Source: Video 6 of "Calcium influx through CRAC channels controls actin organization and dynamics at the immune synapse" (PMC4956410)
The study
The authors let human T cells spread on glass coated with anti-CD3 antibody, which stimulates the T cell receptor so that the cell forms a contact resembling an immune synapse. They image this contact and test what calcium entry through CRAC channels does to the actin cytoskeleton there.

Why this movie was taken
It tests an acute change of extracellular calcium on a contact that has already formed. One Jurkat cell (human leukaemic T cell line) expresses F-tractin-P-tdTomato, which binds filamentous actin; brighter grey means more labelled F-actin near the glass. The cell had spread in 2 mM calcium; it is then perfused with calcium-free solution and later with 2 mM calcium again. The label at top left gives the solution ("2 Ca" in the first and last frames). Single greyscale panel, TIRF microscopy, showing only about the lowest 200 nm of the cell, viewed face-on. One image every 5 s, 119 frames; no clock is printed. Scale bar 5 µm.

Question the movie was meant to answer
Does changing extracellular calcium alter the distribution or movement of F-actin at the contact, and if so where, how soon and is it reversible?

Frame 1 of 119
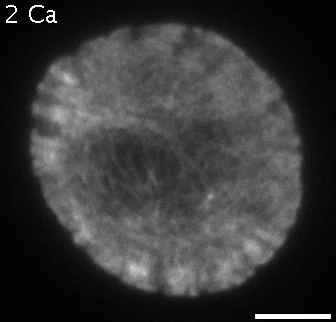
This Jurkat cell has flattened against anti-CD3 glass into a nearly round contact about 17-18 µm wide, with its actin arranged as in a mature synapse. F-tractin marks a broad outer band of dense F-actin with brighter patches and short radial ribs at the margin, probably folds or denser parts of the lamellipodium. The off-centre interior holds less F-actin but is not empty: fine filaments cross it, a curved strand borders part of it, and one small bright focus sits inside. Because TIRF sees only the lowest 200 nm, membrane lifted off the glass would also look dim.

In T cells generally, receptor signalling drives Arp2/3-dependent branching at the edge, and the network flows inward, helped by myosin II, and disassembles toward the centre. The same signalling, through PLCγ and IP3, empties the ER calcium store, so STIM1 gathers near the plasma membrane and opens Orai1, the CRAC channel pore. Calcium entry should therefore be possible in 2 mM calcium, though nothing here reports it.

Calcium-free perfusion will cut that influx while the anti-CD3 remains, testing whether entry sustains the actin-poor centre and inward flow. One frame cannot show flow, so this is the baseline for organisation only.

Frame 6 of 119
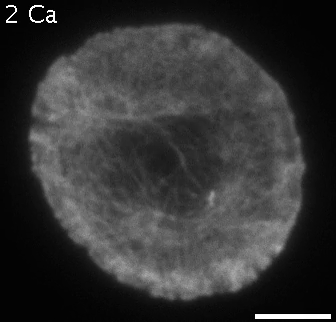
Still in 2 mM calcium, the cell keeps rebuilding its actin while holding its spread area. Over 25 s the outline barely moves, yet the brightest marginal patches fade or spread out and most of the dark radial gaps between them fill in, leaving a more even, finely scalloped band. The edge is probably polymerising new F-actin about as fast as older network leaves or disassembles, although renewed membrane contact with the glass could also fill the gaps. The patches fade roughly in place, so they do not by themselves demonstrate inward flow.

The interior loses F-actin, most clearly on the side away from the cell's brighter flank, so the actin-poor centre gains a sharper border. The curved strand now stands out as a thin bundle, possibly contractile actomyosin, while the bright focus hardly moves and so seems anchored.

None of this follows a calcium change: it sets the level of spontaneous remodelling that any response to calcium-free solution must exceed.

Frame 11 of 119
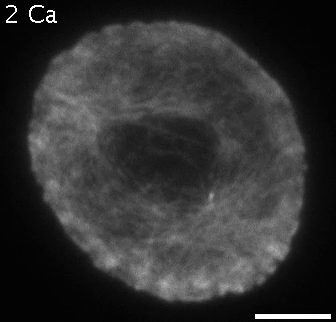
Still in 2 mM calcium, the cell is clearing F-actin from its centre while renewing it at the edge, so the synapse looks more ring-like with no change of solution. The thin strand that ended near the bright focus shortens and kinks within about 10 s, then breaks into faint pieces and is almost gone by 25 s. Cofilin-type severing and depolymerisation is a likely cause, though contraction, or lifting out of the TIRF layer, could also remove it. The focus stays put, so it does not depend on an intact strand. Fine strands now follow the smoother border of the centre, perhaps as actomyosin arcs.

At the margin, one dense patch drifts inward by roughly half a micrometre as it spreads and fades, while new patches appear at the edge. The network behind the edge moves the same way around nearly the whole contact, at about 20-27 nm/s, so retrograde flow is established. The outline meanwhile advances by only about 0.1 µm, so edge polymerisation must slightly outpace this flow, and central clearing is part of the baseline.

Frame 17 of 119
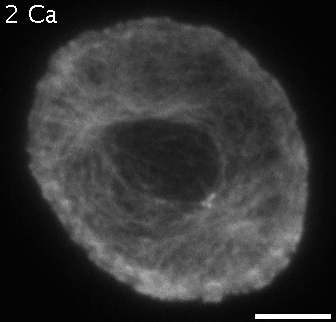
Still in 2 mM calcium, the cell finishes the inner border of its actin ring without enlarging the central clearing much. Over 30 s the faint filaments crossing the centre largely disappear, while F-actin gathers into thin, continuous strands around it, one along the flank beside the bright focus and another, initially broken, on the side nearest the denser margin. By 20-25 s this second strand reaches the focus and then smooths into a curve. Concentric fibres also appear outside it. Such arcs in other T cell synapses carry myosin II, so contraction probably straightens and aligns these filaments, while severing or lifting from the glass could clear those left inside.

The focus grows and branches where the strands meet but barely moves, strengthening the idea of an anchored node.

At the margin, separate patches merge into a more even band and the outline shifts only by tenths of a micrometre, consistent with continuing edge assembly. A sharply bounded, actin-poor centre is therefore the state that calcium removal will challenge.

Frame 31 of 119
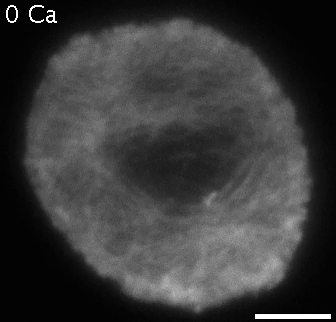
The cell dismantles and rebuilds the inner border of its actin ring, mostly while still in 2 mM calcium. The strand on the flank beside the bright focus splits, thins and is lost over about 45 s, so the clearing merges with the dim zone beyond it and widens on that side by about 1 µm. The opposite strand loosens into a branched mesh, then fragments. Severing and contraction probably both contribute, as severed filaments can no longer hold the border. The sharp border in my last note was therefore transient. Newly aligned fibres beside the focus suggest that arcs are reassembling farther out, and the network keeps flowing inward at 15-20 nm/s. The focus outlasts the strands that met there.

Calcium-free solution arrived at most 10 s ago. The ring now looks smoother and the clearing's edge softer, partly through slight defocus, which also blurs the focus. F-tractin signal over the whole contact also rises by about 10% in the last 5 s, more than it changed in any single step before the switch, which defocus would not obviously produce. One step cannot establish a calcium response: influx should fall quickly, but cytosolic calcium and actin turnover need time to follow.

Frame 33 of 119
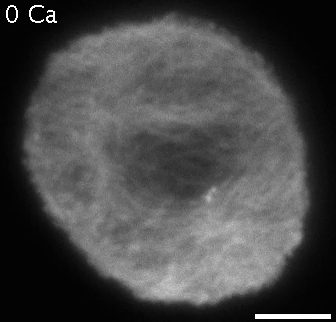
The cell is gaining F-actin over its whole contact and refilling its actin-poor centre, a response in the direction expected if calcium entry limits F-actin. Between about 5 and 20 s after the switch, total F-tractin signal climbs to about 40% above its level in 2 mM calcium. The interior gains most, by about 70%, and the lamellipodium about 20%. Whole-contact signal had varied by only about 5% around its mean over the last 90 s of baseline, so this exceeds spontaneous remodelling. The clearing's border advances inward by up to about 1 µm on the flank away from the bright focus, and faint strands cross the remaining gap. The arcs beside the focus merge into a more even mesh.

The flow that carries the network inward slows at the same time, from about 18 to about 10-12 nm/s, though blur makes this estimate rough. Cytosolic calcium is probably falling as pumps export it without CRAC influx to replace it. Weaker disassembly, slower inward clearance, or new polymerisation inside the ring could each let F-actin accumulate. Slight defocus smooths the image but would not brighten it this much; closer membrane contact or deeper TIRF illumination still could. The outline barely advances, so spreading does not explain the filling.

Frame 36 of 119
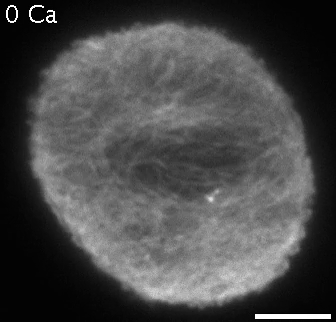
The cell keeps an actin-poor centre 25-35 s into calcium-free solution, but one that now holds nearly twice as much F-tractin signal as before the switch and is threaded by a loose mesh. Central signal peaks at about 20-30 s and starts to ease. Fine, mostly lengthwise filaments cross the clearing, and one curls around a small dark spot near its end away from the bright focus. Lower calcium may let such filaments survive longer by weakening severing or contraction, although similar strands crossed the centre in 2 mM calcium. The image sharpens again while the contact stays about 40% brighter than in 2 mM calcium, so defocus accounts for the earlier smoothness but not for the added F-actin.

The mesh between centre and margin thins slightly as the lamellipodium keeps gaining, now about 30% denser than before the switch, and a patch brightens at the edge within 10 s. Inward flow has slowed to about 9 nm/s, half its earlier speed, so network may be piling up behind the edge because it is carried away more slowly. The outline and the focus shift together by only about 0.2 µm, so the contact is not spreading.

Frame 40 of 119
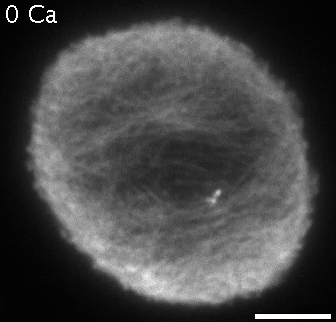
The cell is sorting its extra F-actin into a dense lamellipodium around a thinner interior, 45-55 s after the switch. Over 20 s the mesh between centre and margin thins, by about a fifth, while the marginal band goes on gaining, to about 35% above its level in 2 mM calcium. Central signal also falls from its early peak but stays about a third above the pre-switch level, so part of the refilling persists. Beside the focus, parallel curved bundles emerge from the mottled mesh from about 10 s, and strands align along the clearing on the opposite flank. Residual actomyosin contraction may align them while disassembly removes the mesh between. The curled filament disappears within 5-10 s and other crossing filaments become fainter.

The network behind the edge now flows inward at only about 8 nm/s, less than half its speed in 2 mM calcium, in images that are sharp again. This slowing and the denser lamellipodium both exceed the baseline, so the cell has responded to losing calcium. The outline advances by less than 0.1 µm even though flow has slowed, so the edge must also be adding less network per unit time there, or packing it more densely. The focus stays in place.

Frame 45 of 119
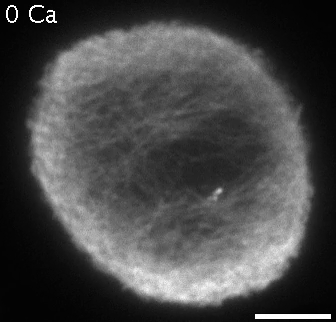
The cell is replacing its aligned strands with a crisscrossed mesh that encroaches on one end of the actin-poor centre, 70-80 s into calcium-free solution. Within 10-15 s, fine strands occupy the end of the clearing farthest from the bright focus, shortening it from roughly 11 to 8 µm. The parallel bundles beside the focus then splay and branch around small dark gaps, and the long strand on the opposite flank also breaks into a mesh, so the alignment in my last note was transient. With less calcium, weaker myosin II activation or filament severing could let unaligned F-actin survive. Comparable mesh formed in 2 mM calcium, so this pattern alone is only a hint.

The lamellipodium gives the firmer evidence. It has become more even and about 40-45% denser than before the switch, with its inner part gaining most, while the outline hardly moves. The network there now creeps inward at about 6-7 nm/s, roughly a third of its speed in 2 mM calcium. Continued polymerisation with slower inward clearance, weaker disassembly, or both would build up F-actin this way. The focus stays in place, though one of its two points dims.

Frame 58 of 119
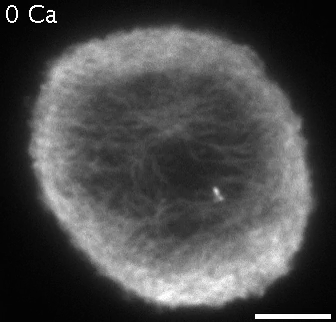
The cell holds a dense lamellipodium around a sparse interior mesh, while the last concentric strands give way to strands of mixed orientation, about 135-145 s into calcium-free solution. The dense band gains only a few per cent more F-actin, and its inner border sharpens beside the bright focus without shifting by more than about half a micrometre. Assembly and disassembly have therefore come close to balance at a higher F-actin level than in 2 mM calcium. The network in the band still creeps inward at about 5-7 nm/s, and the outline changes by only tenths of a micrometre, so this is not spreading.

The actin-poor centre fluctuates: strands cross it within 20-30 s, it reopens beside a curved strand, then fine filaments reach in from the flank, leaving a smaller, rounder clearing. The interior never fills densely. Around it, the preference for concentric alignment that survived the first minute has disappeared. This loss now outlasts the brief changes seen earlier, strengthening the case for weaker contractile organisation at low calcium.

The focus swivels but stays in place, so its two points are probably linked; the dimming I noted was transient.

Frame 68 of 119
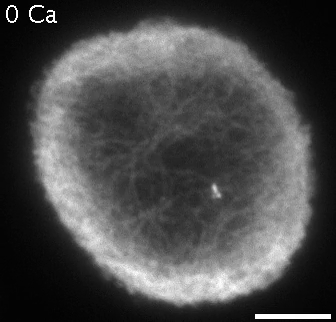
The cell now sorts its F-actin into a sharply bounded lamellipodial rim and an interior net with no dominant direction, about 185-195 s into calcium-free solution. Within 15-25 s, strands beside the clearing gather into a branched, star-like bundle and then loosen into fine mesh, so filaments still bundle or contract locally but do not rebuild the concentric arcs. Their prolonged absence fits weaker myosin II organisation at low calcium, although myosin is not labelled.

The flank away from the focus gains a slightly denser, patchier band, while hazy F-actin along the inner edge of the band near the focus thins by about half a micrometre. Disassembly or clearance therefore continues without calcium entry. Overall the rim holds nearly steady at about 50% above its level in 2 mM calcium, while the network within it creeps inward at only about 5-6 nm/s. Edge polymerisation probably sustains the rim, with only a local bulge of about half a micrometre.

The central clearing shrinks to a small oval crossed by faint strands, but another sparse zone opens nearby, so the interior is not simply refilling. The paired focus stays in place.

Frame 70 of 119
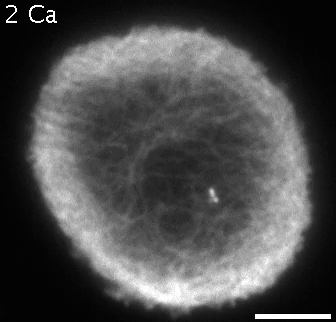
The cell is realigning part of its interior net into a curved strand around a wider clearing, just as calcium returns. Beyond the clearing's flank away from the bright focus, loose strands consolidate into a continuous arc, with fainter roughly parallel strands outside it. The clearing extends from about 3 µm to roughly 4-5 µm, though faint filaments still cross it, and the radiating bundle nearby gives way to mesh around a small sparse pocket.

With stores probably still empty, Orai1 channels would be ready to conduct at once, and renewed calcium could activate myosin II and promote severing. But the 2 mM label is at most 5 s old and the strand was already curving in calcium-free solution, so this may be spontaneous.

At the margin, the earlier bulge flattens while a dense patch and small protrusions form on the opposite side, suggesting local polymerisation. The focus shifts the same way by about 0.3 µm, so part of this is probably whole-contact movement or perfusion drift. The broad lamellipodium has not yet reversed.

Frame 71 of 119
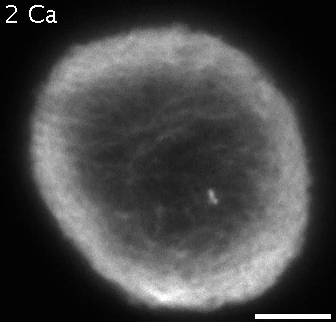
Within one 5 s interval, 5-10 s after calcium returns, the cell begins to lose F-actin over its whole contact, reversing the trend seen in calcium-free solution. Total F-tractin signal falls by about 9%, the lamellipodium by about 10% and the interior by about 15%. The curved strand breaks up: its stretch along the clearing's flank away from the bright focus disappears, while the rest straightens and lies roughly parallel to neighbouring strands. The mesh walls around the nearby sparse pocket also fade, so the two dim zones merge into one broad, poorly bounded clearing.

Renewed entry through Orai1 could do this quickly, by activating myosin II to pull strands straight and by promoting severing or disassembly of the rest. The timing fits, but the image blurs and the focus's two points run together, so a small focus shift or lifting of the membrane probably exaggerates the loss of fine strands. The surviving strands suggest it is not the whole cause.

The lamellipodium stays broad, although small protrusions and bright patches smooth out, again partly blur. Whether the F-actin loss continues once focus recovers will be the test.

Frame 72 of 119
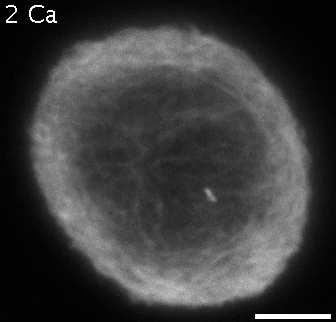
The cell rapidly sheds F-actin from its lamellipodium 10-15 s after calcium returns and begins to realign what remains along the band's inner edge. In this single 5 s step F-tractin signal falls by about 14% over the contact, most where the band was densest, while the interior stays at the lower level it reached in the last note. The fall continues as fine detail starts to return, so it is unlikely to be blur. Faster disassembly, slower polymerisation at the edge, or both could cause it; slight lifting could add to it.

Faint curved fibres now follow the inner border on the far flank and on the dense band nearest the focus, the first hint of concentric arcs since they were lost in calcium-free solution. The network also moves inward again at about 20 nm/s, several times faster than before calcium returned. Renewed Orai1 influx probably activates myosin II, which would align and pull filaments, while severing thins the loose mesh. The straight strands left in my last note largely fade, and a thin branched strand appears on the side away from the focus, so the clearing is not empty.

The edge retracts by about 0.2-0.3 µm. The focus is now a short rod.

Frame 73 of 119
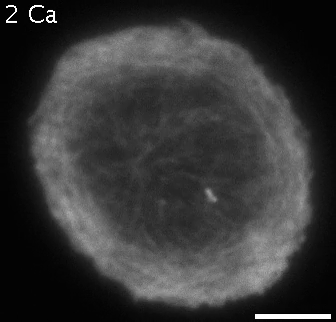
The cell has now lost most of the F-actin it gained without calcium, only 15-20 s after calcium returns, and its inner lamellipodium becomes more consistently concentric. F-tractin signal falls another 10% in this step, leaving the contact about 30% dimmer than when calcium returned and close to its level before calcium was removed. The loss is greatest in the densest stretch of lamellipodium, which becomes more even, probably through faster disassembly or slower polymerisation there. A change this large and coordinated exceeds the spontaneous remodelling seen in 2 mM calcium.

Faint curved fibres follow the band's inner edge on the flank nearest the focus and toward the densest margin, and the network moves inward at about 30 nm/s, faster than in the starting 2 mM calcium. This fits renewed Orai1 influx raising myosin II contractility, although neither is labelled. A thin strand bows across the clearing beside the focus, and the short, irregular strands at the clearing's far side partly fade. The interior as a whole has not dimmed further, so central clearing lags the lamellipodial loss.

Small protrusions form and one shoulder flattens, so the edge remains active without marked net retraction. The focus broadens and bends in place.

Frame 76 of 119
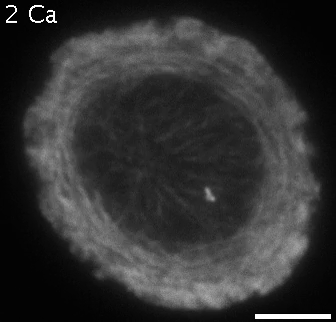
The cell now rebuilds its actin-poor centre and concentric arcs around nearly the whole contact, 30-35 s after calcium returns, turning the rapid loss of F-actin in my last notes into a reorganised ring. Over 15 s the interior dims steadily, by about a quarter, to a sharply edged clearing about 11-12 µm wide. Parallel arcs line the inner lamellipodium within 5-10 s and then multiply, though they stay least distinct beside its densest flank. The strand crossing the centre fades, leaving faint, short, largely radial filaments. The arcs move inward at about 28 nm/s, several times the speed in calcium-free solution and about half again as fast as in the starting 2 mM calcium. In other Jurkat synapses such arcs carry myosin II and sweep inward [PMC5560663].

Orai1 channels left open by depleted stores probably let calcium surge in, strengthening myosin II contraction and filament severing. Central lifting could add dimming, and sharper focus helps reveal the arcs, but neither explains progressive clearing, alignment and faster flow together.

The margin becomes ragged and patchy, advancing locally by up to about 0.5 µm, so edge assembly continues and whole-contact retraction did not open the centre. The focus stays in place, so it resists this clearance.

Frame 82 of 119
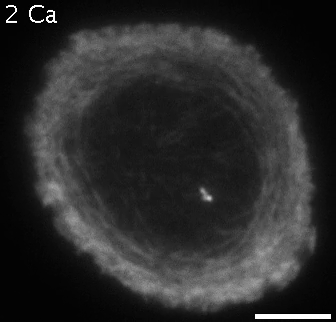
The cell holds its actin-poor centre open 60-65 s after calcium returns, so the recovery has now outlasted the brief remodelling I used as a baseline. Over the first 5-10 s the faint central filaments radiate from one point like an aster; within another 10 s they mostly disappear, while the focus persists. Severing boosted by calcium is a likely cause, though lifting from the glass would look similar.

The ring meanwhile separates into a denser outer lamellipodium and a dimmer inner zone of concentric arcs, with dark gaps opening between them by 10-15 s. The inner arcs then loosen and their border shifts inward by roughly half a micrometre on some flanks, consistent with myosin-driven inward flow and disassembly at its end.

The margin's ragged protrusions peak within 10 s, then give way to an even, finely scalloped rim, and the edge retracts locally by about 0.5-1 µm. Edge assembly therefore probably continues but no longer outpaces inward flow there.

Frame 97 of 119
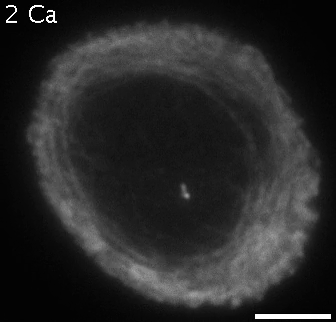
The cell maintains the calcium-restored ring and leaves its centre almost free of F-actin 135-140 s after calcium returns. The last faint central filaments fade mostly in the first 50 s, while the clearing stays about 11-12 µm wide. Restoration therefore looks sustained, probably through continued Orai1-supported contraction and severing, although bleaching could hide the faintest filaments.

The ring keeps remodelling unevenly. Beside the focus, sharp arcs give way after about 35-50 s to a broader, patchy band that extends roughly 1 µm inward, perhaps because network delivery locally outpaces disassembly. Concentric arcs persist elsewhere, including one separated from the lamellipodium by a dim gap. Marginal protrusions keep changing with little net spreading, suggesting edge assembly still balances inward clearance.

The focus drifts about 1.3 µm toward the centre, mostly within 50 s, while the outline does not shift with it. I should revise my “anchored” reading: this structure is persistent but mobile. Its attachment may have loosened, or inward cytoskeletal forces may be pulling it.

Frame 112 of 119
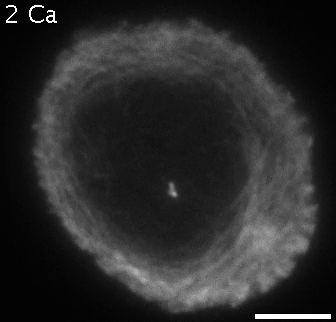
The cell sustains its calcium-restored ring 210-215 s after calcium returns by continually rebuilding it. The clearing stays about 11-12 µm wide but becomes more tapered. Faint filaments reappear in it within 10 s and again after 40-60 s without accumulating, so the last filaments had not gone for good, as I implied. Severing or inward clearance probably removes them as fast as they form.

On the flank beside the focus, F-actin condenses into a persistent dense patch within about 25 s. From roughly 50 s, the broad band's inner part resolves into curved fibres alongside the patch, so the arcs lost there earlier are reassembling, probably under myosin II tension. The separated arc on the neighbouring flank disappears within 10-25 s, then fresh parallel fibres form there.

The focus moves another 0.8 µm inward, mostly between 10 and 40 s, then stops, suggesting intermittent pulling or release. Regular marginal ribs appear beyond the dense patch, consistent with continuing edge polymerisation, while the contact shows no net spreading.

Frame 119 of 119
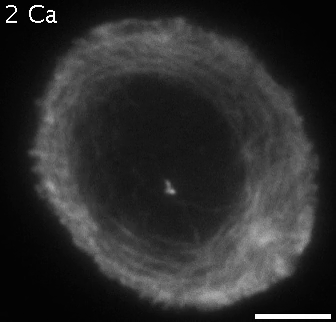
The cell ends the movie with its calcium-restored ring intact and still turning over, 245-250 s after calcium returned. Strands cross the clearing and mostly vanish within 5-10 s, probably through severing. Over the last 20 s concentric arcs fill its tapered end, moving that border inward by about 0.5-0.7 µm and leaving a rounder clearing about 11 µm wide. These arcs separate with dim gaps between them, suggesting actomyosin bundling, and the network keeps flowing inward at about 17 nm/s. A fine filament now reaches from the nearly stationary focus toward the ring, possibly a tether.

At the margin, the regular ribs flatten while a dense patch appears within about 25 s. On the opposite side a thin lamella emerges and joins the rim, a local advance of under 0.5 µm, so edge polymerisation continues.

In this cell, losing calcium raised F-actin over the whole contact within about 20 s and slowed inward flow to less than half within about a minute, while the interior lost its concentric order over about two minutes. Restoring calcium reversed the first two within about 20 s and rebuilt arcs and a clear centre within about 35 s. This supports a reversible role for calcium entry, although calcium and myosin were not measured here.

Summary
This T cell holds its contact by adding F-actin at its lamellipodium and moving and dismantling it toward the centre. In 2 mM calcium (0 to about 145 s) the network behind the edge flowed inward at about 15-20 nm/s (somewhat faster at first), strands formed and broke within tens of seconds, the centre was only partly cleared, and the contact spread slowly (radius +0.4 µm). Calcium-free solution presumably stopped CRAC entry. Within about 20 s F-tractin signal rose by about 45% over the whole contact, first most strongly in the interior. It then settled into a lamellipodium about 50% denser, while inward flow fell to 5-7 nm/s and concentric order in the interior was lost over about two minutes. The edge advanced by only about 0.2 µm. Calcium returned at about 345 s. Signal fell by about 30% and flow restarted within 15-20 s, peaking near 30 nm/s, and by 375 s an actin-poor centre 11-12 µm wide lay inside arcs. This ring persisted to 590 s, flowing at 15-18 nm/s. Calcium probably promotes actomyosin contraction and F-actin disassembly, and may restrict where actin polymerises, but myosin, cofilin and cytosolic calcium were not imaged.

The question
The movie answers it: yes, for both distribution and movement. Where: without calcium, F-actin accumulates in the lamellipodium and, less, in the interior; with calcium it is confined to a ring of arcs around a cleared centre. How soon: removal raises total F-actin above baseline variation by frames 31-33, 5-20 s after the switch, and flow is halved by frames 34-40; loss of interior alignment takes until about frame 58. Restoration lowers F-actin and restarts flow in frames 71-73 and rebuilds the clear centre by frame 76. Reversible: F-actin level and flow return, and the final centre is emptier than before removal. Focus shifts blur frames around both switches, but the changes persist in sharp frames. This is one cell with no solution-exchange control. In a second cell of the study (Video 12), F-tractin likewise rose by nearly 20% on removal and fell by more than a third on return.

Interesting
1. The restored centre is larger and emptier than the starting one, and flow overshoots before settling. Store-depleted cells may have more open Orai1 channels, so calcium could overshoot; slow synapse maturation could contribute. Bleaching is an unlikely main cause, since total signal does not decline during the last 85 s of baseline or the last 150 s. Sure of the difference, unsure of its cause. Test: image calcium with F-actin, and compare untreated and Orai1-blocked cells over the same time.

2. Flow falls about threefold without calcium, yet the edge hardly advances. If assembly at the edge continued at its old speed against slower flow, the edge should have moved out by over 1 µm. Assembly at the edge must therefore slow, or polymerisation spread through the band and densify it. Fairly sure of the mismatch, unsure of its cause. In Video 12, the actin regulator Abi1 leaves the edge without calcium and returns with it, which favours a shift in where actin polymerises. Test: follow photoactivated or single-molecule actin at the edge and inside the band.

3. The bright focus survives every clearance, then moves about 2.5 µm after calcium returns, mostly between 65 and 180 s, to a place about 1.2 µm nearer the contact's centre. It could be actin at an organelle, an adhesion or a probe aggregate. Sure it moves; its identity is a guess. Test: co-image centrosome, endosome and adhesion markers with a second actin probe.

